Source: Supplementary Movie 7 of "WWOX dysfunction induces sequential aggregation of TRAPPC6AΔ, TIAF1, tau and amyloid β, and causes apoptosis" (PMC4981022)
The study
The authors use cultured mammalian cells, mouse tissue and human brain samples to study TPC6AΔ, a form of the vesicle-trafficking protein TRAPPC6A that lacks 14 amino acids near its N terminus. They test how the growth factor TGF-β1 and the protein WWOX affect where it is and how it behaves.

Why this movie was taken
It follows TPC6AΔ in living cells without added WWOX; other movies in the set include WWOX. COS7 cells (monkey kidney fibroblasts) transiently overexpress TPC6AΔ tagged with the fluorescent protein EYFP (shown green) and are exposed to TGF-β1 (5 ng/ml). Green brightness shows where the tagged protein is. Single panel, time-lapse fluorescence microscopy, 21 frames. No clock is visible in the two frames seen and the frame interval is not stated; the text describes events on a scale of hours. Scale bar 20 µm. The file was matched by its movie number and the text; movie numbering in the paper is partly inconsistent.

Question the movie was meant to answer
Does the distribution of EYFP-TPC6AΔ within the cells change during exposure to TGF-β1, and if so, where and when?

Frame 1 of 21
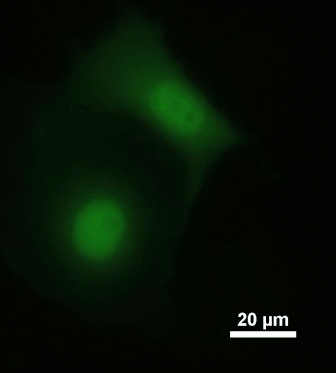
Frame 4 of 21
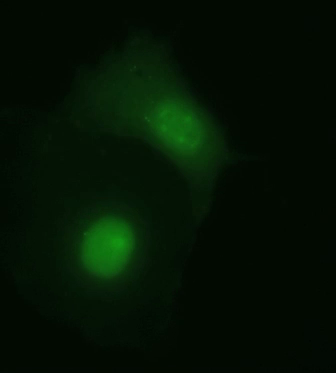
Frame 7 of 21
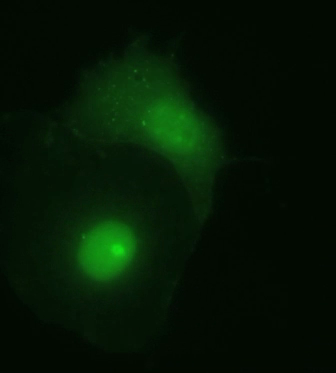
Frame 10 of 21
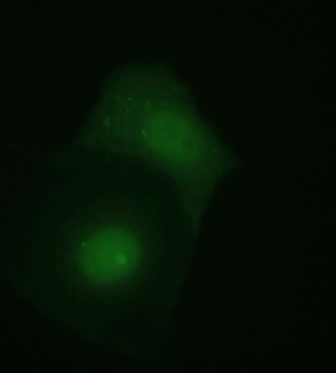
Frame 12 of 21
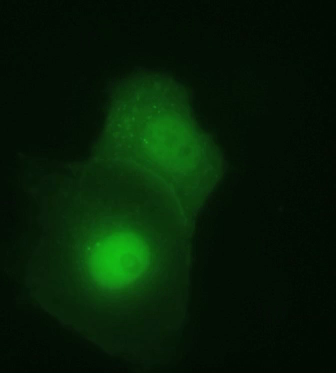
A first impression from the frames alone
One nuclear site goes from TPC6AΔ-dim to a bright body to lasting exclusion. Frames show a weakly dim site at the start, a growing bright body in frames 4-9, declining contrast in frames 10-11, and a sharply dark disc from frame 12. The bright phase survives large brightness changes and the dark phase survives both dim and bright views, so one exposure change does not explain it. Inference: TPC6AΔ reversibly binds or condenses in a nucleolus and is then expelled, perhaps as rRNA synthesis or nucleolar composition changes during the later contraction. The nucleolar entry and exit reported by this group fits, but here clearance comes at about the time this cell starts contracting, so stress could be the trigger rather than TGF-β1.

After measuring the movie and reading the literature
Tagged protein fills, then leaves, a nuclear spot
In one of the two cells filmed, the tagged protein TPC6AΔ gathers into a bright body at a nucleolus-like spot and later leaves a dark disc there; the change is in the pixels, and the source paper already shows and describes it.

One of the two nuclei in this movie shows the change described. A slightly dim patch brightens into a compact body, peaks at about 1.5 times its surroundings in frame 8, fades through frames 9 to 11, and is a dark disc from frame 12, at 0.77 to 0.90 of its surroundings. Dim and bright frames agree, so exposure is not the cause. The observation is confirmed for this nucleus only.

What is missing comes first: no z-stack, nucleolar marker or time-lapse of EYFP alone is available, so identity and cause are untested. The same measure of caution applies to repetition. The second nucleus keeps dark nucleoli and has separate bright spots in frames 3 to 8. None of five other movies repeats fill-then-clear, and Movie 8, also with TGF-β1, keeps a dark site throughout.

The likeliest reading, about 65%, is that the protein forms a core inside a nucleolus and then leaves or is lost. The bright body is smaller than the later disc, lies in the same place, and leaves a faint patch in frame 12. Movie 4, one cell with added WWOX, shows a bright core growing inside a dark ring and staying (frames 6 to 12 measured). Movies described as untreated or S35G keep dark nucleoli, the latter until the cell contracts. The main rival, about 25%, is two objects at different depths with a change of focus. The neighbour's side-by-side spots and nucleoli, and the image jump between frames 11 and 12, favour it; the gradual course and the differing time course in the two nuclei do not.

Contraction as the trigger is weakly disfavoured. Fading starts by frame 9 and strong shrinkage comes later, from about 24,300 to 14,700 pixels between frames 11 and 18. A second measure agrees for the late shrinkage but dips slightly at frames 10 to 12, so some overlap is possible. Whether the protein moves to the cytoplasm, or is degraded, cannot be seen.

The source paper reports the event. Its text says that TGF-β1 brings TPC6AΔ to the nucleolus and that it migrates out in less than 6 h, citing this movie; Figure 5g, top row, is this cell, bright at 2 and 4 h and dark at 6 h. Figure 2 gives related fixed-cell data for the endogenous protein. A companion commentary and an earlier paper repeat parts of it, and reversible nucleolus-related inclusions are known for another protein.

So the finding is real and already published. What remains is a contrast curve from one nucleus, and a one-against-one contrast with the WWOX movie that carries no claim.

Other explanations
(1) Bright body and dark nucleolus at different depths, focus moving from one to the other: about 25%. For: widefield single plane; refocus possible at 2-3 and 11-12; the neighbouring nucleus has both objects separately, and its spots fade by about frames 9-11. Against: same position; gradual rise and fall; the neighbour's spots weaken from frame 3 while this body rises to frame 8; similar edge width in 8-9 and 12-13; patch in frame 12; core inside nucleolus in Movie 4. (2) Exposure or display scaling: under 2%. (3) Defocus alone: under 3%; defocused frames of Movies 4 and 5 blur the dark nucleolus but make no bright body. (4) Remaining causes of a real but different event, such as a non-nucleolar body: about 5%. Separate question, trigger of clearance: contraction or dying, about 15%; timing mostly against it but measured roughly. Light or overexpression stress instead of TGF-β1, and degradation in place instead of exit, are not excluded.

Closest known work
Nearest: PMC4981022 (opened), the source itself: same cell, same entry and exit, in text and Fig. 5g; only the contrast curve and rough timing against contraction are left. PMC4650446 (opened, passages): commentary restating the shuttling. PMC4414138 (opened, passages): same group, TPC6A and TPC6AΔ aggregate in the nucleolus on TGF-β1; no exit in those passages. PMC11791210 (opened, passages): nucleolus-related RPL11 inclusions under MG132 or heat shock, cleared on recovery and followed live; different protein and stimulus. PMC11347172 (abstract only): live nucleolar-nucleoplasmic shuttling after DNA damage.

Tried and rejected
A check tracker: sound for frames 3-11 only; at frames 1 and 12-19 it jumped away from the site (values such as 1.10 in frame 13 would contradict the dark disc, but are not at it), replaced by a check. In a check the tracked centre in frame 15 is saturated and gives 1.00. Movie 4 tracker jumped from frame 13; only 1-12 used. Whole-field area mixes both cells. Ray radius was a second test of contraction timing and was less clear than the area measure. Upper-nucleus tracker failed in several frames after 8. Frame interval of 30 min (21 frames, 10 h) is inference; figure hours were not matched to frames.

